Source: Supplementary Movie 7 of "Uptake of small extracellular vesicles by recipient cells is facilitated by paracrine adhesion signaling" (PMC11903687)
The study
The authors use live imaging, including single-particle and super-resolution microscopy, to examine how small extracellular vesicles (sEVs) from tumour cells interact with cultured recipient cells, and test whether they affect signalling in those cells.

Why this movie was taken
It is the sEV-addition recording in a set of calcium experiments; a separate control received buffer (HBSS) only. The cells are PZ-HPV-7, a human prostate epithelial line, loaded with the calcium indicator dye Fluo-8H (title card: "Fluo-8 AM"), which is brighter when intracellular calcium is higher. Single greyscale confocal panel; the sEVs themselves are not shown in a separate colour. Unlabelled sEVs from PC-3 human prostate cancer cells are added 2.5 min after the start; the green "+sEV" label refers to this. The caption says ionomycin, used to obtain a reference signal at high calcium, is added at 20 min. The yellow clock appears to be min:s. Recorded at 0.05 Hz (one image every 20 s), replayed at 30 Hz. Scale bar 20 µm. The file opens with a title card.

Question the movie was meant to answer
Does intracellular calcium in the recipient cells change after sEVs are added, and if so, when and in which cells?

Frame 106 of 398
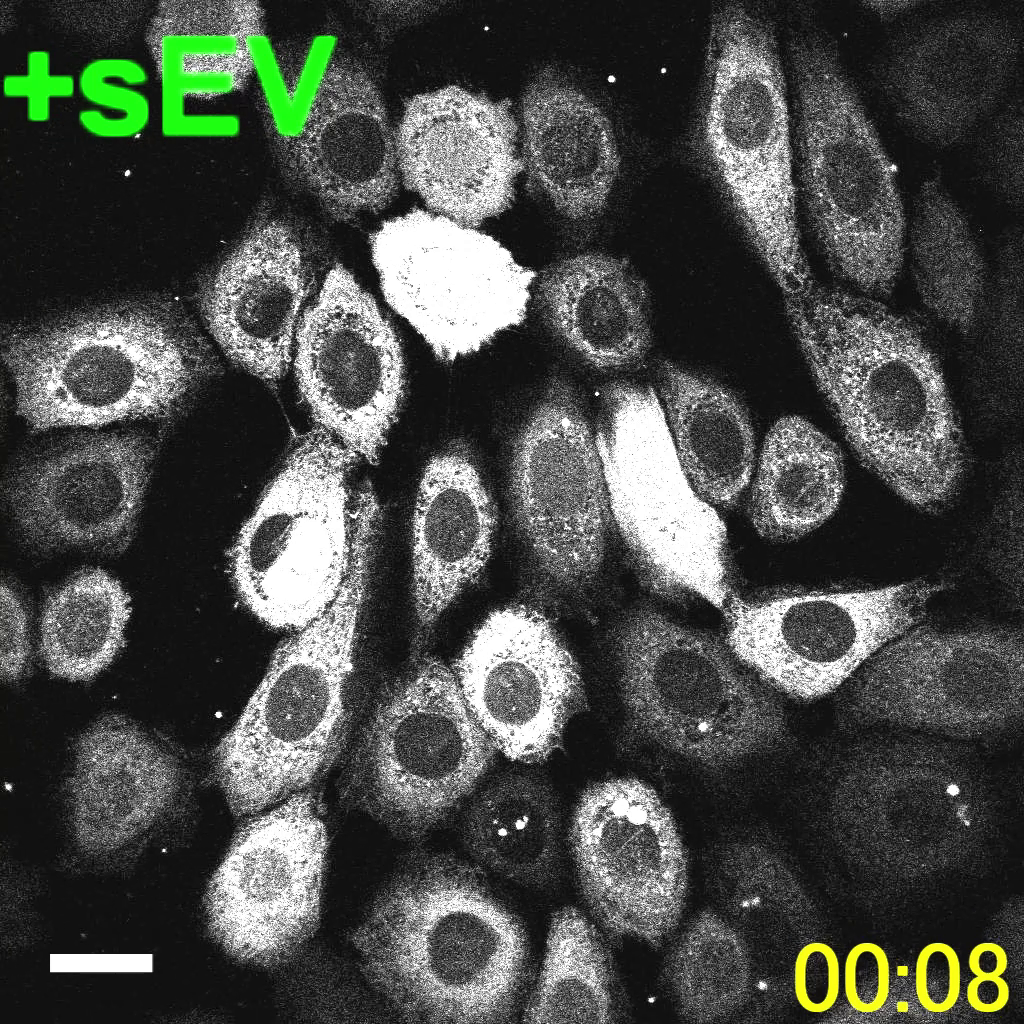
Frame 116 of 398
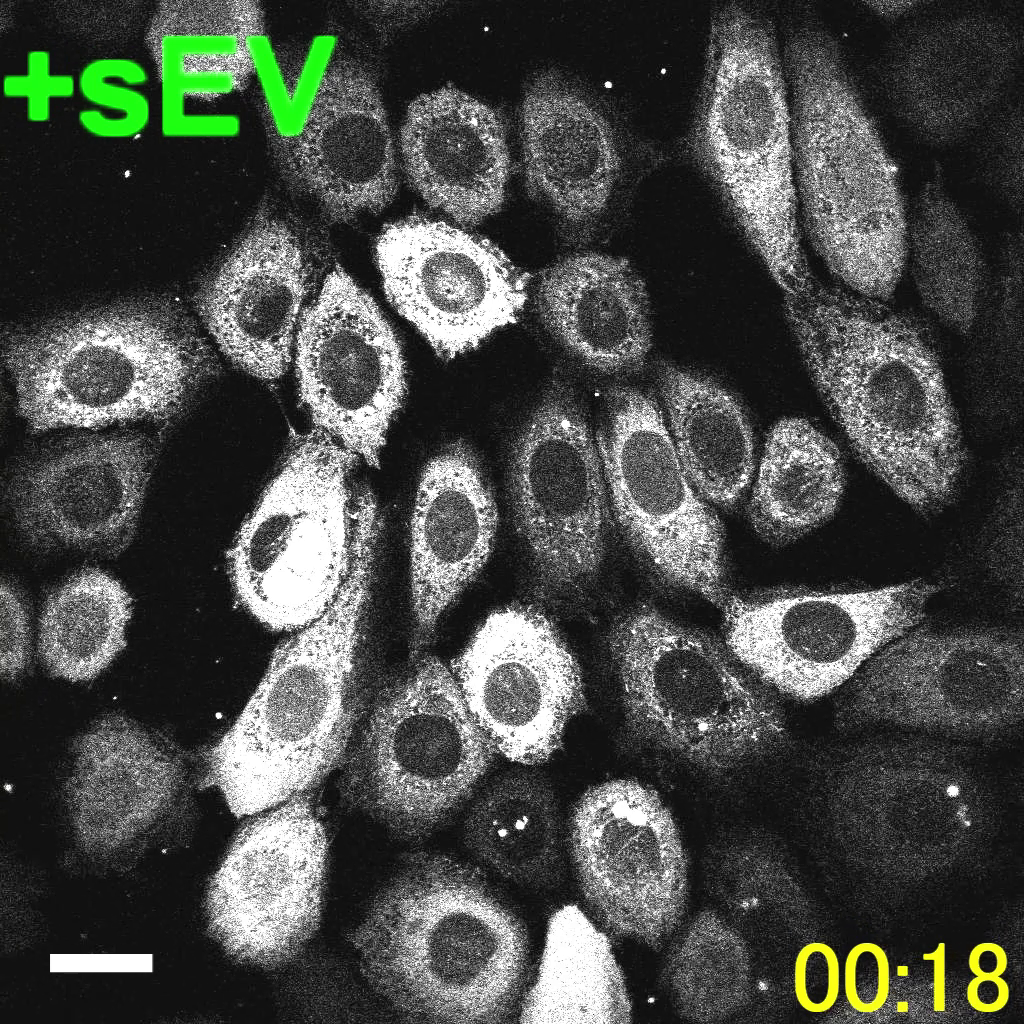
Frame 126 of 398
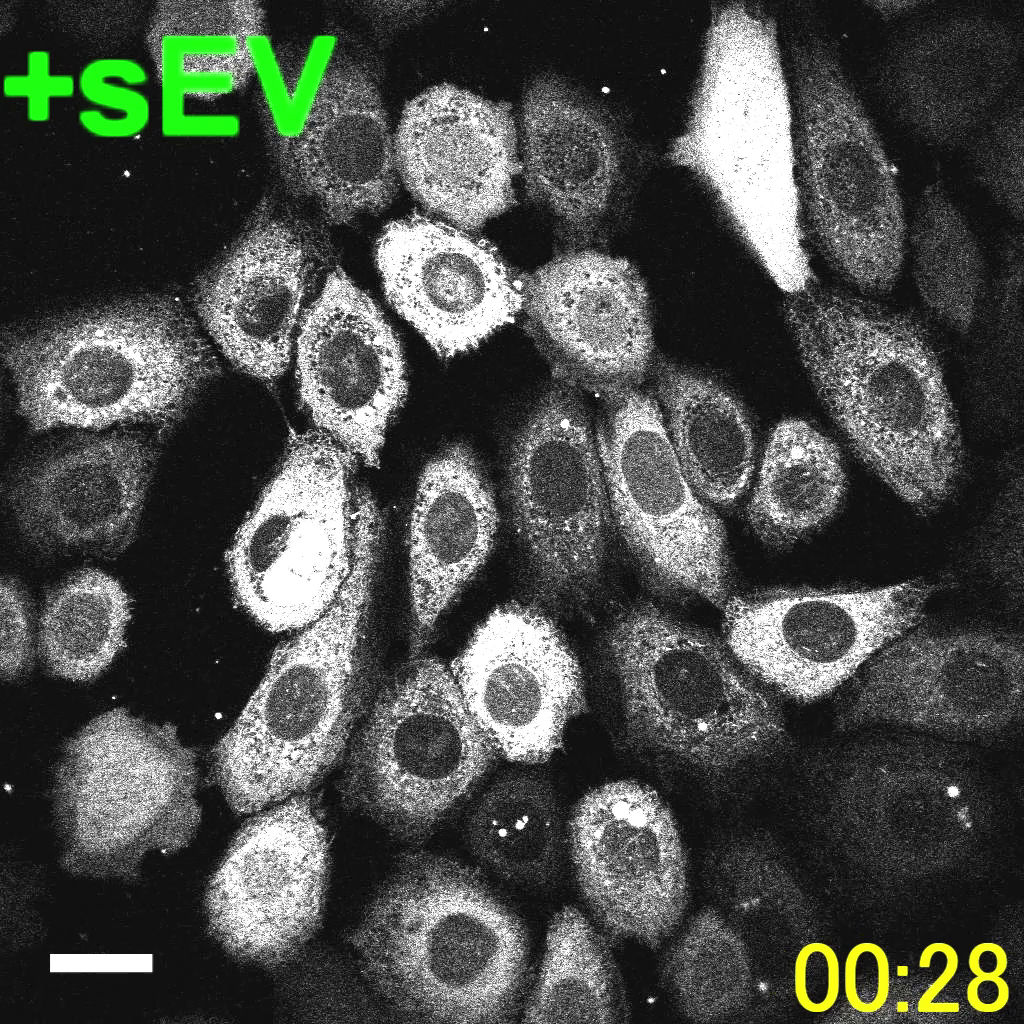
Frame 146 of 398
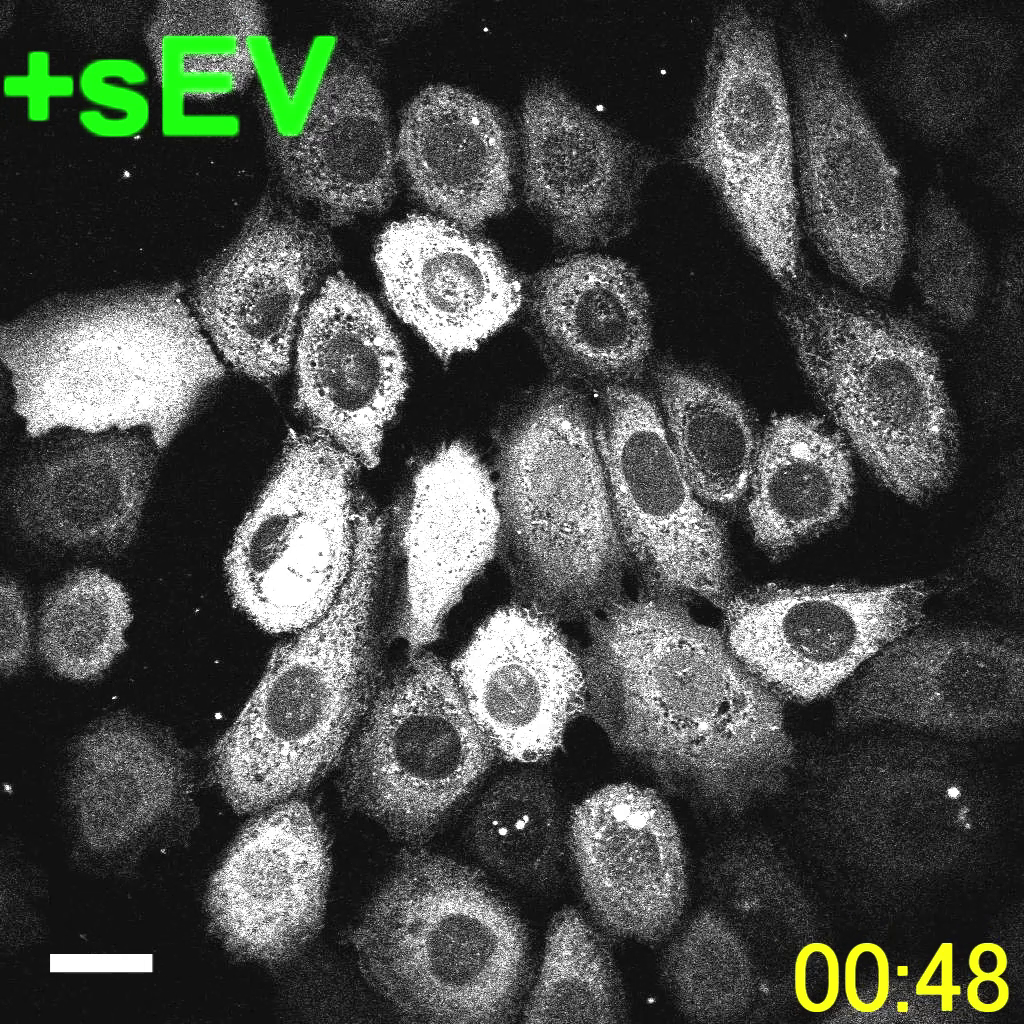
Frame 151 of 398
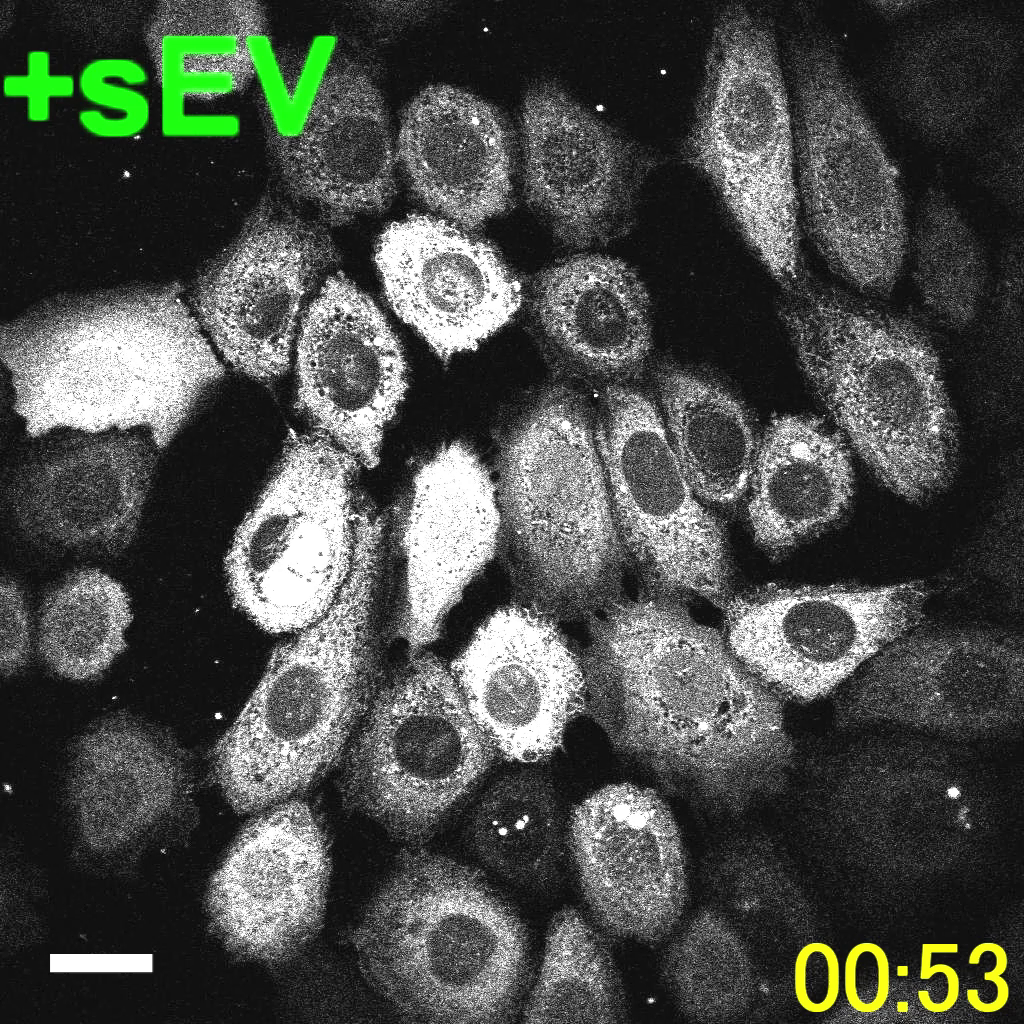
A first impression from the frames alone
SEV addition is followed by an asynchronous burst of single-image calcium transients, not a shared plateau. Seen: four cells brighten in the first new image after addition, then different cells fire in later images, most recovering by the next image. My earlier count was nearly three rises per image early, against about 0.6 in the baseline. Established: Fluo-8 brightens with calcium, and IP3-driven release can be all-or-none and delayed. Inference: each cell may cross a threshold when enough vesicles engage its surface, so delay would encode local vesicle encounters rather than bulk dose. Added fluid or ATP released by disturbed cells could also do this.

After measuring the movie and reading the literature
Vesicles set cells flashing at different times
In one movie, 18 of 35 prostate cells gave brief calcium flashes at differing times in the minutes after tumour vesicles were added, a response the source paper and its peer-review file already show and discuss.

The needed test of the first reader's idea, each cell's delay against the vesicles bound to it, cannot be run: no vesicles are visible, and no control calcium movie is supplied. What follows is the burst itself, in one movie.

The burst is real. Each of 38 images is held for about ten frames, and frame 106 is the first new image after the label. In 35 hand-placed cell regions, two events crossed 1.3-fold in eight baseline images, 29 in the next twelve (starting 5, 3, 5, 1, 5), and five in the last eighteen. Eighteen of 35 cells responded, ten more than once; seventeen did not. First delays ran from 16 to 196 s, and every event filled a single image.

A focus disturbance at frames 76-96 could have exaggerated this. With those images removed, 15-18 cells still respond across nine settings, with 20-29 events. The contrast with late images stays strong (p at most 2e-5), but with only five clean baseline images it is moderate (p 0.003-0.016). The paper's traces dip at addition in a similar way, so fluid may have gone in before the label and the absolute delays are uncertain.

A wave carried by ATP should recruit neighbours. I found no clustering, synchrony or front, but published waves spread within 10-40 s, so 20 s sampling could miss one. The paper's HBSS and vesicle-depleted controls are the better evidence against it, together with inhibition of talin, Src, PLC and IP3 receptors.

The finding is already in its source. Supplementary Fig. 13a plots cells peaking at different times, Supplementary Fig. 18 shows spikes as PLCgamma2 recruitment levels off, and the text says delay lengthens at lower vesicle concentration. A reviewer pointed out the long, variable delays and multiple peaks in this same movie. Only the whole-field counts are added here.

Build-up to an IP3-dependent spike is the best explanation, resting on the paper's experiments. That delay encodes local vesicle encounters is a conjecture with evidence on both sides. Bound vesicle number does vary between cells, but PC-3 vesicles bind PC-3 and PZ-HPV-7 cells at similar density while only the latter respond, PLCgamma2 is not enriched beneath single vesicles, and cells given one uniform soluble agonist also spike at random, differing times (PMC5646906; PMC12373179).

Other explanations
1. Fluid addition, mechanical or ATP response, about 10% as main cause. For: handling disturbance at frames 76-96; ATP waves are known in PC3 and A549 after mechanical injury (PMC2857883). Against: HBSS and exomeres give little response (Fig. 7c); co-firing cells are no closer than in shuffles (mean 245 vs 243 px, p = 0.53), no excess synchrony (p = 0.38), no delay gradient. Those nulls are weak at 20 s sampling: the published waves spread in 10-40 s, and I had no visible wave as a positive check. The paper reports no apyrase test in the passages read.
2. Spontaneous spiking, under 3% for the burst. 2 of 35 cells fired in baseline and 5 events fall in the last 18 images, so some early events must be spontaneous; a tenfold temporary rise is not. The short clean baseline (5 images) leaves this at p about 0.003-0.016.
3. Focus or display artefact, under 2% for the burst. It may account for a few of the marginal 1.3-1.4-fold events; 20-23 remain at 1.5-fold.
4. Soluble agonist carried with the vesicles, about 5%. Against: Tim-4-purified sEVs work and exomeres do not (Fig. 7c). Not testable in the movie.
5. For the spread of delays only: intrinsic IP3/ER variability instead of encounter number. At least as likely, and not separable here.

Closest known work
Nearest: PMC11903687 (source, opened): same movie, same asynchronous transients, dose-dependent delay and PLCgamma2 build-up. Left as new: only the whole-field numbers (18 of 35 cells, delays, repeats).
PMC5646906 (opened, passages): HEK293T cells given a uniform carbachol step fire random, heterogeneous calcium spikes, some only at onset; same kind of asynchrony, soluble agonist.
PMC12373179 (opened, passages): random IP3-induced spikes and large cell-to-cell spread in HEK293; model, no vesicles.
PMC13054211 (opened, one passage): calcium flux proposed as a readout of EV surface signalling; no such data there.
PMC2857883 (opened, passages): mechanically triggered, apyrase-sensitive calcium waves in A549, also seen in PC3; basis of rival 1.

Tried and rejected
Clustering of co-firing cells: none (p = 0.53). Excess synchrony: none (p = 0.38). Delay against x or y: rho -0.27 (p = 0.28), 0.01 (p = 0.97). Dye brightness of responders against non-responders: p = 0.78. Even/odd alternation of counts (21 vs 6, p = 0.006) was noticed after the fact; the jitter test gives no support; not claimed. Baseline comparison of p = 6e-5 replaced by the stricter one. First script failed on an index and was rerun.

